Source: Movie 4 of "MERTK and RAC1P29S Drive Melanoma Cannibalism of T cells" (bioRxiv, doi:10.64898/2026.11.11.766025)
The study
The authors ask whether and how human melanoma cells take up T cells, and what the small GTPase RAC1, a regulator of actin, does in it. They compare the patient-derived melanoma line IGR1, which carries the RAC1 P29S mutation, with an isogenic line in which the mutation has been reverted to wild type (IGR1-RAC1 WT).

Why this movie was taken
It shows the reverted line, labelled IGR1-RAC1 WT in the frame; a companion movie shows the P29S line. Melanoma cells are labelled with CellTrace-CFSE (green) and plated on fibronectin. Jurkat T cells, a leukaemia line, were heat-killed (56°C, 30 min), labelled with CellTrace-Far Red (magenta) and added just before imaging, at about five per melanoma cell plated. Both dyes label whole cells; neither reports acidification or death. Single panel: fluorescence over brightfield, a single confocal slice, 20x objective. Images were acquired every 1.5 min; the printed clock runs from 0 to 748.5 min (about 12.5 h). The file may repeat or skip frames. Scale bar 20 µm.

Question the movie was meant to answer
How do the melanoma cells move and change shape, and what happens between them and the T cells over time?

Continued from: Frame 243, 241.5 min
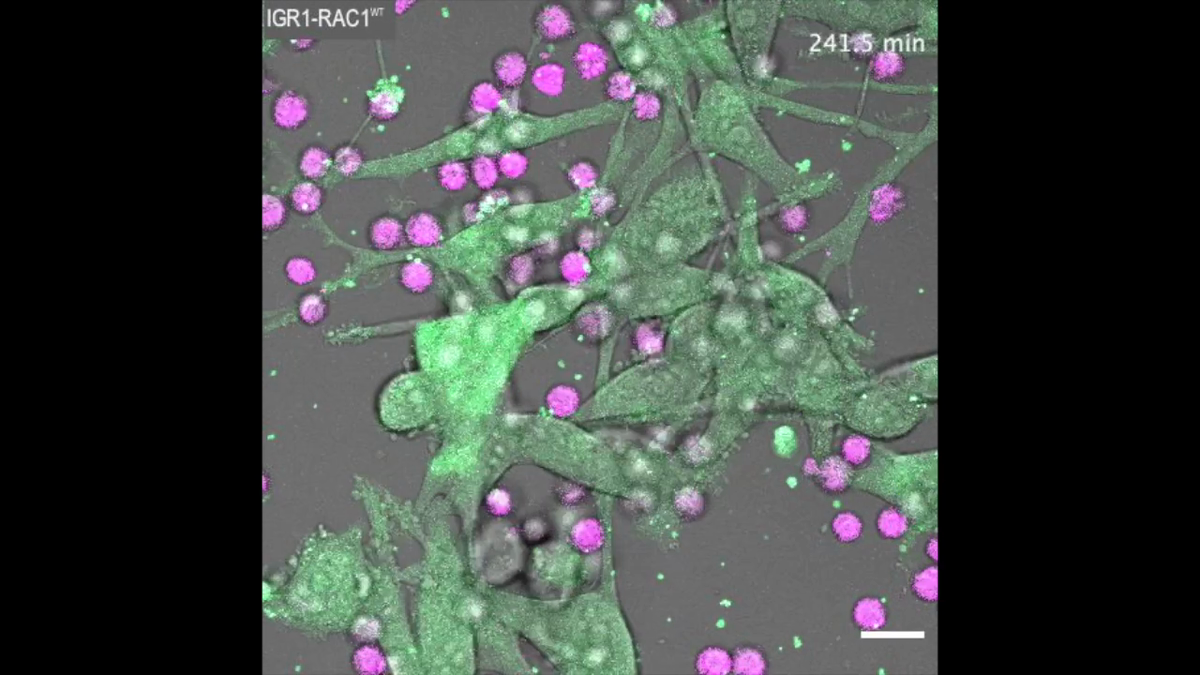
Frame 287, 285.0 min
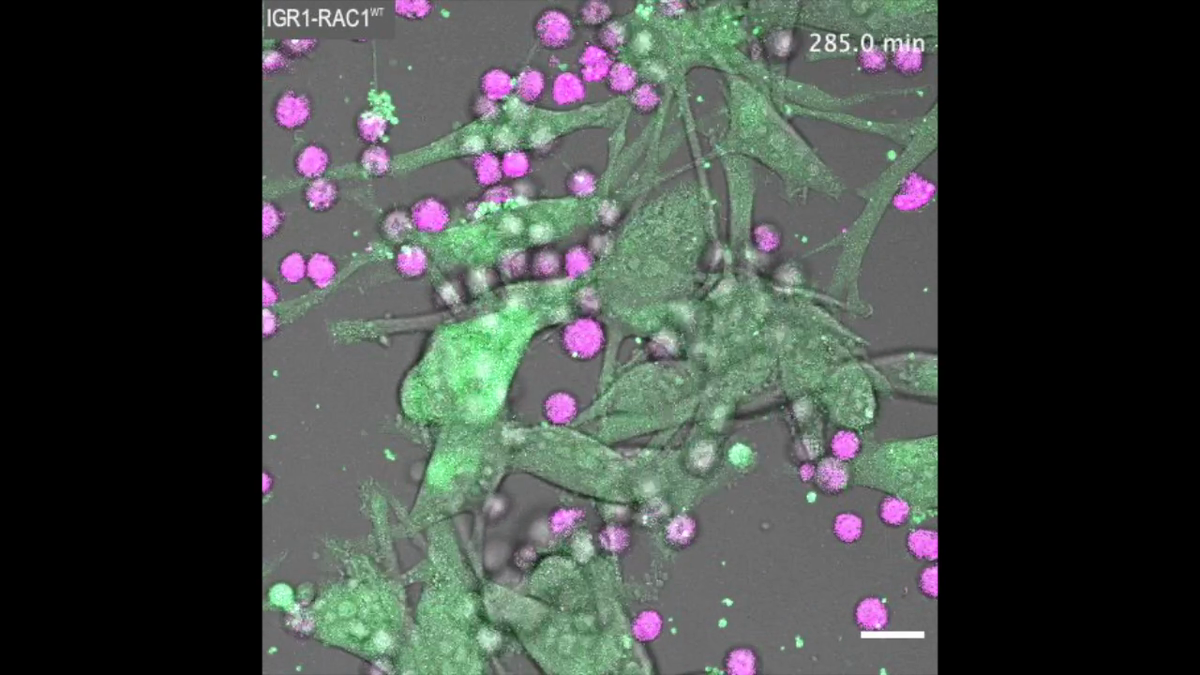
The lower-gap melanoma bodies are re-adhering as mitotic rounding would predict, which supports division. The right-hand one is easiest to follow: it loses its sharp rim between about 264 and 271.5 min and flattens against the cell below. The left-hand one fades from focus by about 258 min, and from about 266 min a second CFSE-labelled lobe flattens just below that place, so it is probably the sister settling too.

The branched cell's downward branch thins to strands, probably as contraction outpaces adhesion. That opens a cleft against the brightest cell, where separate pale T cells line up by 285 min. Being pale yet in a visible gap, they again show that dim Far Red signal need not mean engulfment. A T cell beneath the brightest cell's arm also brightens outside it by 279–285 min, weakening the case for capture there.

The compact neighbour broadens into the brightest cell until their outlines join; overlap is likelier than fusion, though the sphere may have been its own lobe. T cells accumulate, but no closing cup is resolved.

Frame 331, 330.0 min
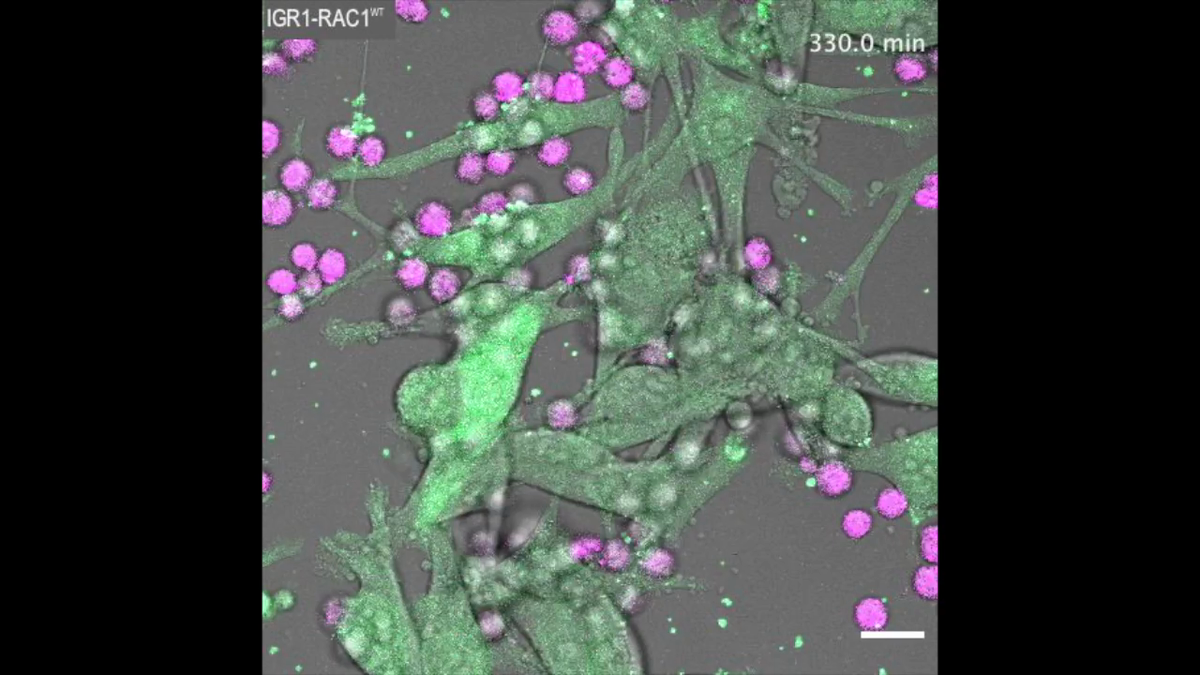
The melanoma cells now extend over some T cells while releasing others. In the cleft between the branched cell and the brightest cell, several T cells slip outward and regain Far Red signal by about 300–307 min, so they were never engulfed. Beside them, the arm above the brightest cell broadens, and two or three pale round bodies lie within its outline from 307.5 min to the end. Another T cell moves about 7 µm to the central cell's margin and pales there by 324 min. These bodies look just like T cells that have reappeared outside other cells: Far Red is dim and CFSE is not excluded around them, so they more likely lie above or below the cells than inside.

The paler neighbour reappears by 307.5 min as a rounded body with a sharp CFSE boundary. Their dyes have not mixed, which supports overlap over fusion or a lobe.

Contraction continues: the upper elongated cell thins and withdraws its outer tail by roughly 15–20 µm after about 305 min. The upper-right cell narrows, leaving a weakly labelled chain of vesicles from about 324 min, perhaps retraction debris or blebs from a dying cell.

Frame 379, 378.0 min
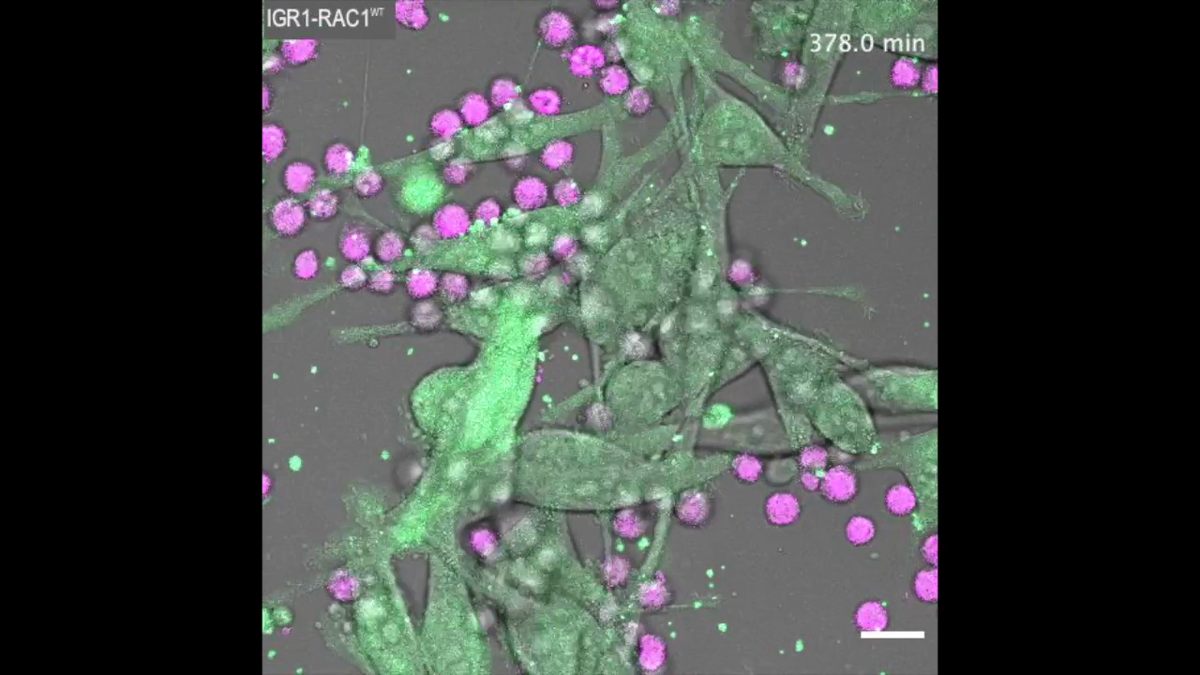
The branched melanoma cell is drawing T cells inward along its outer process. A loose cluster moves about 15 µm toward the cell body, mostly after 345 min and at a steady 0.5 µm/min or so, while T cells resting on open matrix in the lower right barely move. Adhesion coupled to actin flow or process contraction fits this better than drift. The upper elongated cell re-extends its withdrawn tail beneath T cells by 345 min, so that retraction was temporary.

Transport still does not equal uptake: a pale sphere overlapping the cell below the central gap appears to travel across it and regain Far Red signal at its lower edge by 369 min, so it probably lay above or below. Pale bodies persist in the brightest cell's arm, still unresolved.

Meanwhile the central cluster pulls apart, opening a triangular gap, consistent with contraction outpacing adhesion. A blurred, CFSE-bright sphere appears among the T cells only at the end, probably a floating melanoma cell or fragment settling.

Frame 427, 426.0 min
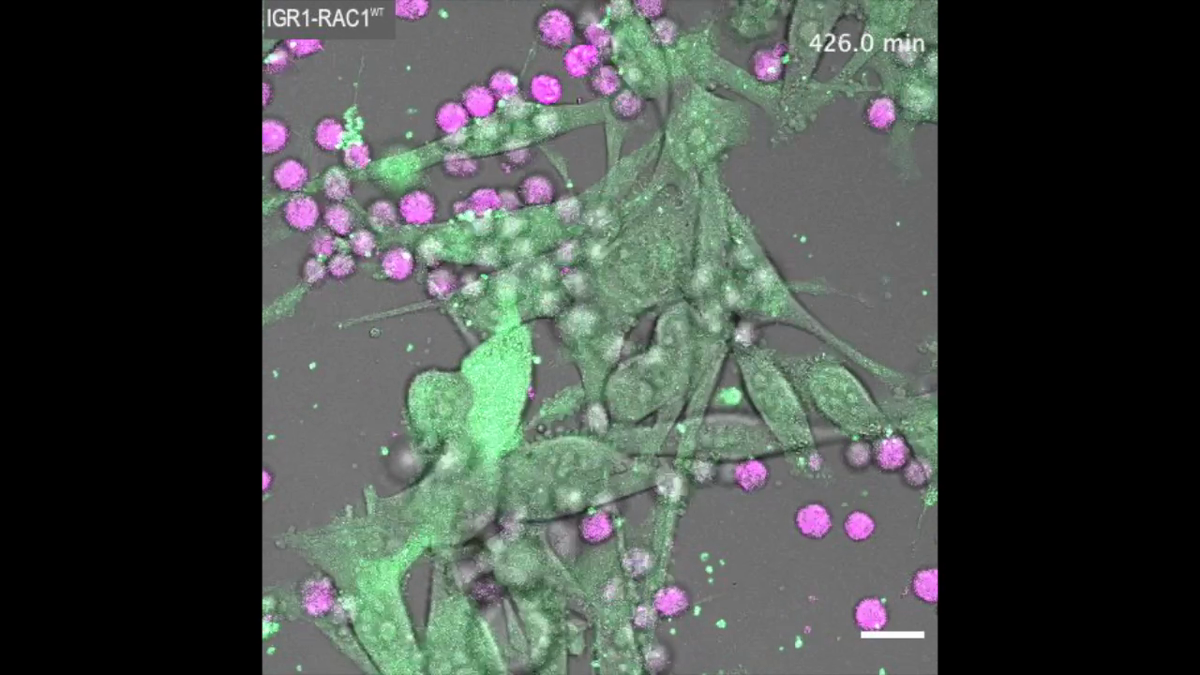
The melanoma cells are covering more T cells as they spread, most clearly on the right of the central cluster. A T cell at that edge dims from about 393 min but is still outside and Far Red-labelled at about 404 min. It pales only as the edge of an advancing melanoma sheet, which runs toward a long new process, crosses it at about 408–412 min, and by 420 min several pale round bodies lie within the sheet's outline. No cup closes around it and CFSE is not displaced by a T-cell-sized void, so simple spreading over or under the T cell explains this better than phagocytosis. The branched cell and the arm below it keep their many pale bodies while reshaping, which fits firm surface adhesion.

Contraction is still abrupt: the triangular cell above loses its roughly 25 µm outer process between 385.5 and 393 min and becomes compact. The brightest cell's upper end narrows to a neck while a spiky sheet spreads at its lower end, suggesting opposite-end contraction and protrusion. The floating CFSE-bright sphere drifts over the upper cell's process, out of focus, and its signal appears to lengthen along it by 417–426 min, so settling or mere overlap is possible.

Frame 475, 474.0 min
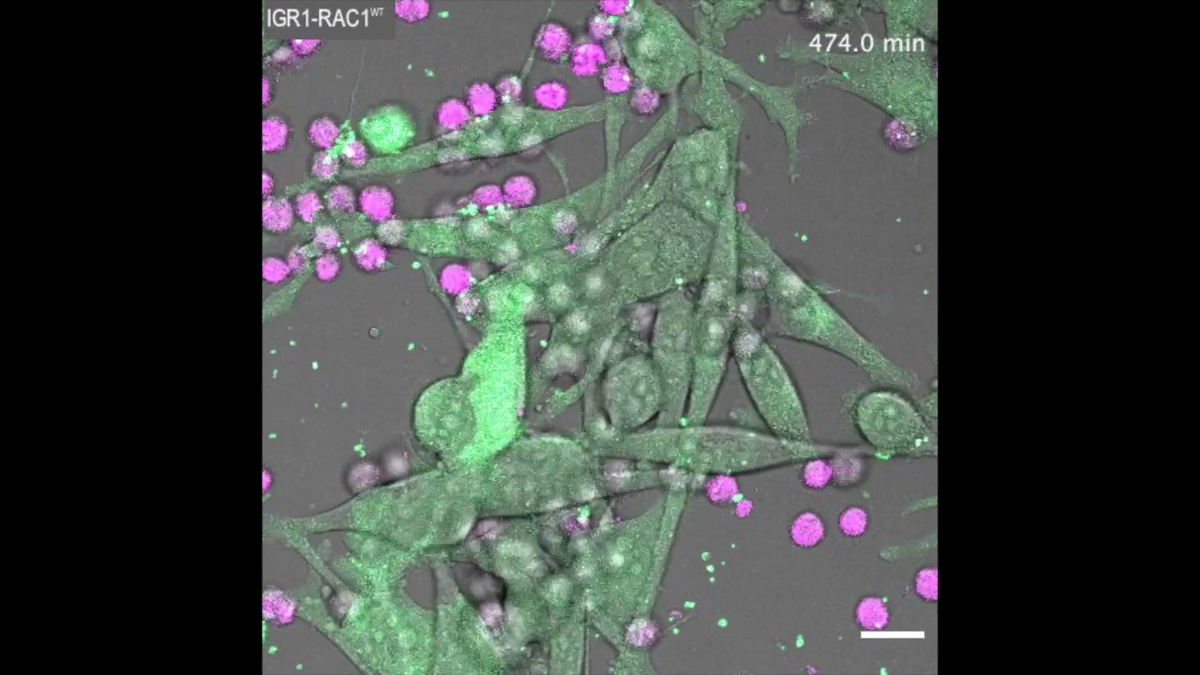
Retraction is again testing which T cells were ever inside, and several were not. Beneath the branched melanoma cell, a pale T cell regains Far Red signal by about 441 min, and another begins to emerge at 474 min as that cell corner recedes. To the right of the central cluster, a dim T cell becomes visible in the gap beside the sheet by 441–450 min, weakening the case for capture there, although other pale bodies stay within the sheet's outline. Below, melanoma cytoplasm broadens around many pale bodies from 450 min, a new site where uptake or simple overlap remains possible.

Contraction also reshapes the melanoma cells: the long, slender process left of the brightest cell withdraws about 35 µm, mostly after 457.5 min, while the spiky lower sheet becomes a smooth taper. The right-hand spindle moves about 15 µm away and rounds up, through lost adhesion or perhaps mitosis.

The CFSE-bright body on the upper process is a sphere beside it at 474 min, so if it is the same body, its apparent flattening was not stable spreading.

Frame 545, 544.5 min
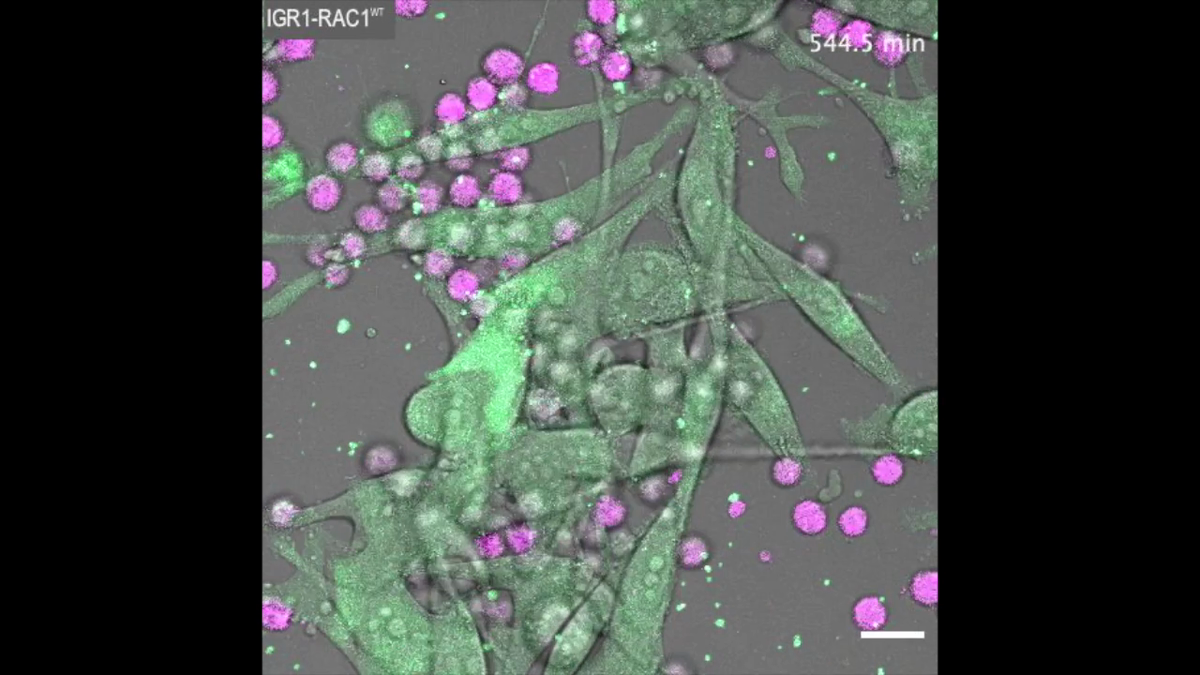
Melanoma cells are drawing T cells in strongly along their left-hand processes, yet many still prove to be outside. T cells with attached CFSE-labelled fragments travel about 15–25 µm along the upper elongated process, while those on its upper edge hardly move; adhesion to inward-flowing actin is a likely cause. Several pale where they overlap the process, without a closing cup. On the lower right, a T cell rides about 25 µm along a melanoma edge after 508.5 min. It looks engulfed while it overlaps the cell at 513–525 min, losing all visible Far Red excess, then brightens fully outside by 544.5 min. One T cell thus passes through the same pale look and back without being taken in.

Below the brightest cell, melanoma cytoplasm recedes and Far Red-bright T cells stand exposed by 520–533 min, weakening that suspected uptake site. Another emerges beyond the right-hand elongated cell by 495 min.

The horizontal spindle gathers its body leftward, leaving a straight, probably taut tether by 508.5 min. The rounded neighbour instead extends a lobe over the brightest cell and downward, recovering protrusion. The CFSE-bright sphere never spreads and fades from focus by 544.5 min, so it is probably weakly attached.

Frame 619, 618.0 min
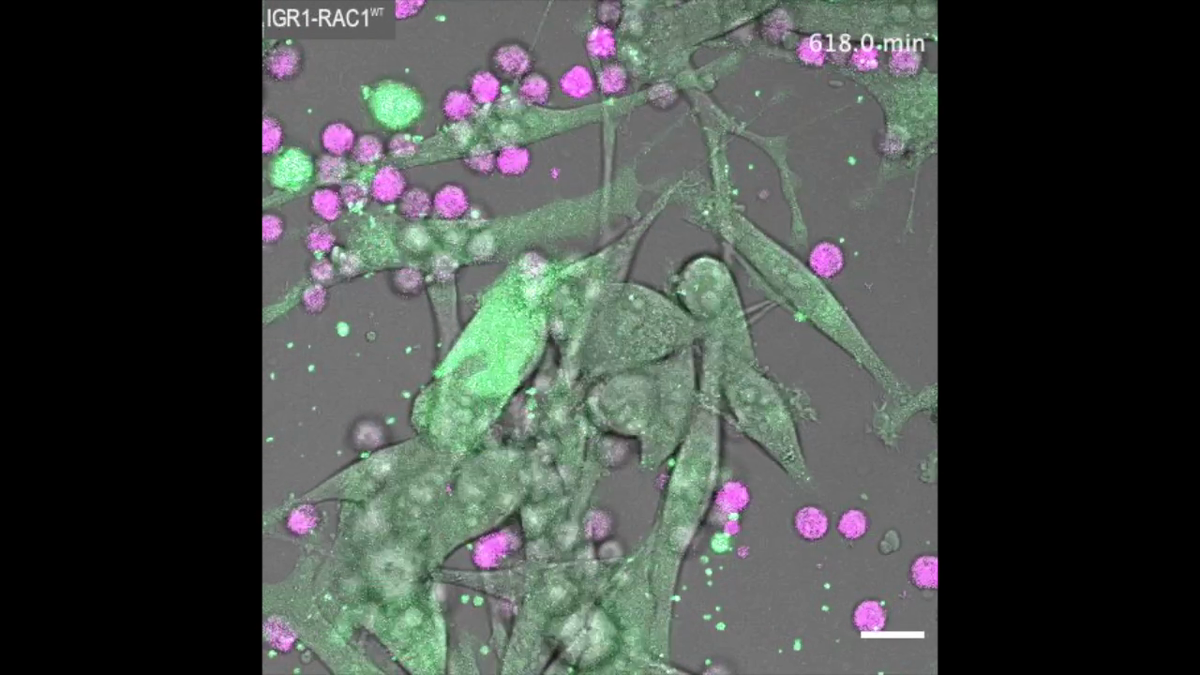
Built-up tension now releases in two melanoma cells. Between 580.5 and 592.5 min, the upright spindle in the central cluster loses its upper hold: its end drops about 30 µm and becomes a smooth, blunt dome, then creeps lower by 618 min. Adhesion failure under actomyosin tension fits this fast-then-slow recoil. In the same interval the taut tether on the right disappears, as do T cells lying along it, probably swept away with it. Its right-hand body is gone by 606 min, when ruffles appear beside the lower tip of the elongated cell nearby; by 618 min they sit at least partly on a process reaching in from another cell, so protrusion persists.

T cells remain mostly on the cell surfaces. One at the central cluster's right edge, pale at 544.5 min, probably regains Far Red signal beside that edge by 568.5 min. Another pales where the brightest cell's upper end meets it by 606 min, but no cup is visible. Pale bodies persist within the branched cell's outline.

The upper CFSE-bright sphere returns to focus, still rounded, supporting weak attachment.

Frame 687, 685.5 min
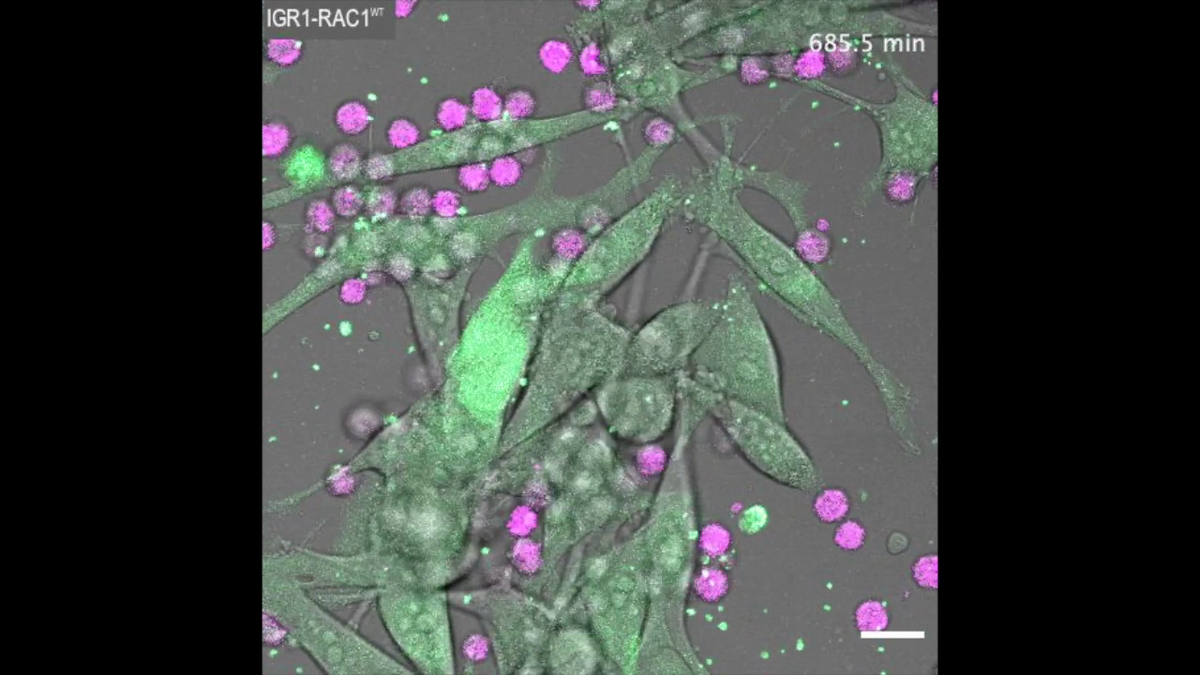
Melanoma cells now regain spread shapes after losing their holds. The recoiled upright spindle changes from a blunt dome into a broad, pointed leaf by about 652.5 min, as expected if actin protrusion and integrin adhesion recover. Beside the brightest cell, melanoma cytoplasm fills the slender upward process, making a thick spindle by 676.5 min, probably as a cell body moves along its own anchored arm. On the right, the neighbouring cell's spiky process separates from the elongated cell by 652.5 min and withdraws, while the elongated cell's tip extends about 20 µm.

A pale T cell below the central cluster regains Far Red signal by about 652.5 min, so it was outside. Another beneath the branched cell travels about 11 µm inward while staying outside. Pale bodies persist within the outlines of the branched and upper cells. They stay dim in Far Red without displacing CFSE, so long retention fits firm adhesion above or below the cells better than uptake, though one slice cannot exclude it.

The larger CFSE-bright sphere drifts away by 640.5 min, confirming weak attachment.

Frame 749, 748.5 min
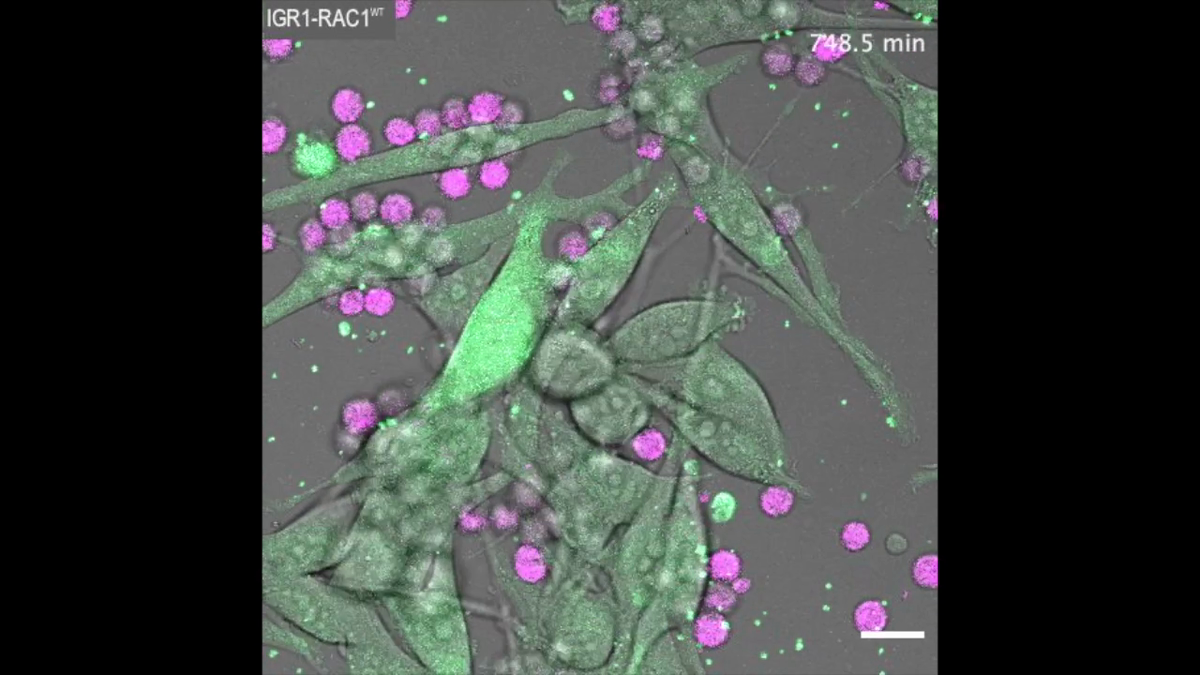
A spread, triangular melanoma cell beside the brightest one now abruptly gives up its shape. It is still flat at 727.5 min but is a sharp-rimmed sphere by 738 min. Actomyosin contraction with loss of adhesion, or mitotic entry, could do this; no division follows before the movie ends.

Melanoma cells still move dead T cells selectively: one near the lower right spindle's tip meets its advancing edge and travels about 17 µm, mostly between 692 and 703 min, while its nearest neighbour shifts only about 3–4 µm, favouring adhesion and pulling over drift. A pale T cell beneath the branched cell brightens outside it by about 696 min, so it was not engulfed. Another pales at 738–748.5 min in the crevice beside the brightest cell, probably by overlap. Below the central cluster, four T cells stand bright by 715.5 min, then several pale again at a melanoma edge.

After 12.5 h, RAC1-WT cells hold, carry and retain T cells at their surface, but no closing cup is resolved and no Far Red-bright T cell sits in a CFSE void inside a melanoma cell. The persistent pale bodies look like T cells above or below the cells; this movie gives no positive evidence of engulfment.

